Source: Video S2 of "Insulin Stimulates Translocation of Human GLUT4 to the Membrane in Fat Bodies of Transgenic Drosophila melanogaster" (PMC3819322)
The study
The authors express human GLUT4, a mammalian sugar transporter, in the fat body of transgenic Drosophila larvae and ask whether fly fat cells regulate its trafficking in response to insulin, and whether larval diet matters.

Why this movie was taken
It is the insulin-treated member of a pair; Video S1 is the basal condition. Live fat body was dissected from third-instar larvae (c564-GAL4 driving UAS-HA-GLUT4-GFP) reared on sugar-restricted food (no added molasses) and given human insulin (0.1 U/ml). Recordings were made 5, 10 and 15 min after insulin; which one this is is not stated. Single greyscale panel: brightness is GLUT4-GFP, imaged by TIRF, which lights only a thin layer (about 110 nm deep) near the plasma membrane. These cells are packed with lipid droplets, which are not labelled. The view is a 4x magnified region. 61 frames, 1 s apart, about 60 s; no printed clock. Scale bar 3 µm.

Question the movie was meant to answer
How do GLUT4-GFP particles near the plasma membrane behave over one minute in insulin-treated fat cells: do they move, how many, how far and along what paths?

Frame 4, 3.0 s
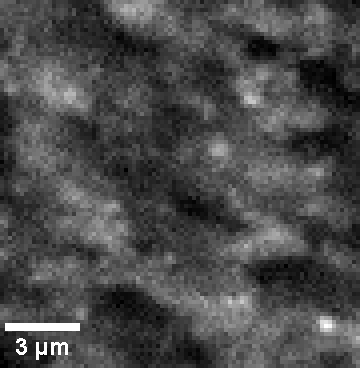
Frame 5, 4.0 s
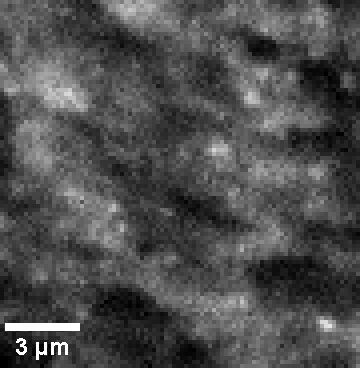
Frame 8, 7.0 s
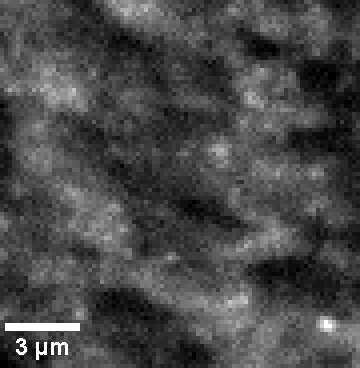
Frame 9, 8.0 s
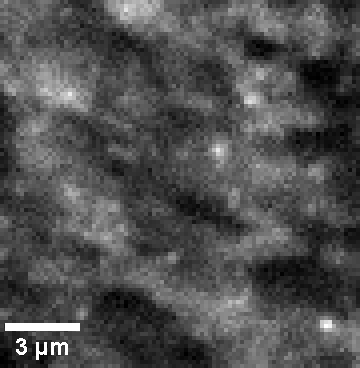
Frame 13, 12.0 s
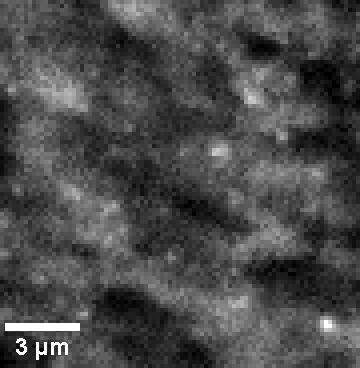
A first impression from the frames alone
GLUT4 vesicle meets a resident vesicle; both leave, stop, and a similar spot runs back out. Seen: one particle runs about 3.5 µm (2-11 s) to a dim spot present there since the start. The joint spot pauses about 2 s, then withdraws, and the resident site drops below its starting brightness. After a stop of about six seconds, a spot of similar brightness runs out along nearly the same line (22-30 s). Inference: the two vesicles may have become linked or fused to each other and then moved as one cargo with opposing motors. This would be vesicle-to-vesicle capture at the cortex under insulin, rather than delivery to the membrane. The vesicles' identity across the dim stop is not certain.

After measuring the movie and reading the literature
Moving GLUT4 spot may collect parked one
In one event in one insulin-treated fly fat cell, a moving spot of sugar transporter ran 3.6 µm to a parked spot and sat on it for three seconds; the place was then empty, and one spot about as bright as the two together went away and came back along a second straight path.

The tests that would prove a shared cargo, two-colour labelling and fast frames, cannot be run on this movie, and one test that could be run weakens the case: parked GLUT4 spots in this cell leave by themselves so often that a departure within any three frames is expected about 25% of the time. What follows is one event in one cell.

Seen: one GLUT4 spot sits still for three frames, then runs 3.6 µm at about 0.4 µm/s to a second spot parked since the first frame. The parked spot is real: subtracting the emptied site leaves a diffraction-sized point, the strongest local change in the field, not a shifted lipid-droplet edge. For frames 12-14 the two are one unresolved spot of amplitude about 100, against 49 before arrival plus 55 added. The spot retreats. In frame 15 some light, 29±6, is still at the parking place; from frame 17 it is empty. A dim spot persists for about seven seconds where the retreat ended, then brightens and runs back out past the old parking place, fading after frame 31. Retreat and run-out share one line to within 0.27 µm, which crosses the incoming line at about 33 degrees near the parked spot.

Brightness favours a joint cargo. At the same column the spot is 41±5 before the meeting and 70-76±6 after it; a change of that size was 0 of 74 windows in other moving tracks, a null trimmed by the detection threshold. The runner's volume, 865, is close to traveller plus resident, 846. Yet evanescent light makes brightness depend on depth: the runner alone varies from 54 to 115, and another mover drifted from 15 to 40.

I put joint departure at 70%, one cargo across the stop at 80%, and the whole sequence near 55%. Untested: fusion or tethering, motors, microtubules, and insulin dependence; the basal movie has no comparable traveller.

The source paper's passages and all its figures show linear runs, two particles on one path, and tethering with fusion, but no meeting between particles. The nearest paper opened reports GLUT4 structures fusing and splitting on microtubules in mouse muscle; another reports insulin-triggered fusion of static GLUT4 vesicles with travelling endosomes in adipocytes. This is a new case of a known kind: one example, in an insect fat cell, of a parked GLUT4 spot apparently carried off by a visitor.

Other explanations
1. The traveller reverses alone and the resident leaves or fades by chance at about the same time (about 20%). For: chance departure in a three-frame window is about 25%; 29±6 lingers in frame 15, though motion blur in a 1 s frame can also do that. Against: the mover is 1.7-1.9 times brighter at matched column after the meeting, a jump rarely seen in other tracks, unless the second path lies shallower.
2. The traveller ends at the stop and a different vesicle makes the run-out (about 15-20%). For: the stop spot is only 25-35, so identity rests on position. Against: a spot is there in every frame 17-23, and retreat and run-out share a line.
3. The resident was the edge of the dark gap that then shifted (about 5%). For: the gap looks wider after frame 16. Against: the loss is point-sized, sigma 1.17 px, and the gap profile further right does not move.
4. The resident fused with the plasma membrane during contact (about 5%). Against: no spread seen and the later spot carries about the summed brightness.
5. Drift, flicker or repeated frames: excluded. A local change in depth is not excluded.

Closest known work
Nearest: PMC10171867 (passages opened): GLUT4-GFP structures in live mouse muscle fibres undergo budding, fusion and fission on microtubule tracks, move both ways, and some are static off the tracks. Same: GLUT4-on-GLUT4 meetings on tracks. Differs: muscle, marked microtubules; the passages read do not describe a parked spot removed by a visitor near the surface under insulin.
PMC9010770 (passages opened): insulin triggers fusion of static GLUT4 vesicles with traveling transferrin-receptor endosomes in 3T3-L1 adipocytes, with the signal rising mainly near the plasma membrane. Same: static GLUT4 joined by a traveller under insulin. Differs: two-colour ratio and single-molecule methods; our traveller itself carries GLUT4, and fusion is not shown here.
PMC3423385 (passages opened): adipocyte microtubules move towards and away from the membrane in TIRF, which could explain the dim stop; nothing on vesicle meeting vesicle in the passages read.
PMC9359993 (passages opened): kiss-and-run of Rab5 or Rab11 vesicles with sorting endosomes; different cargo and cells.
PMC10662051 (search result only): vesicles with opposing motors run, pause and reverse. PMC9882315 (search result only): organelles hitchhiking on endosomes in a fungus.
Left as new: one example in an insect fat cell of apparent pick-up of a parked GLUT4 spot followed by a path change and a return run.

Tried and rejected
Two-spot fits to frames 12-14 gave separations of 0-0.4 px, so the pair is unresolved. Later frames were slightly wide along the path, but motion blur explains this and the across-path width varied too, so width was not used. Automatic linking joined resident, retreat and run-out into one track, frames 1-31, so it cannot settle identity and hand-seeded fits were used. The automatic meeting search found none and missed the known one, so it is discarded. The abrupt-loss count, 21 in the insulin movie and 9 weaker ones in the basal movie, was not used as a rate of pick-ups, because those inspected were mostly spots moving off or fading. First reader's wording refined: the resident vanishes rather than only dropping; the runner is as bright as the joint spot, not as the traveller; the return follows the retreat line, not the incoming one.

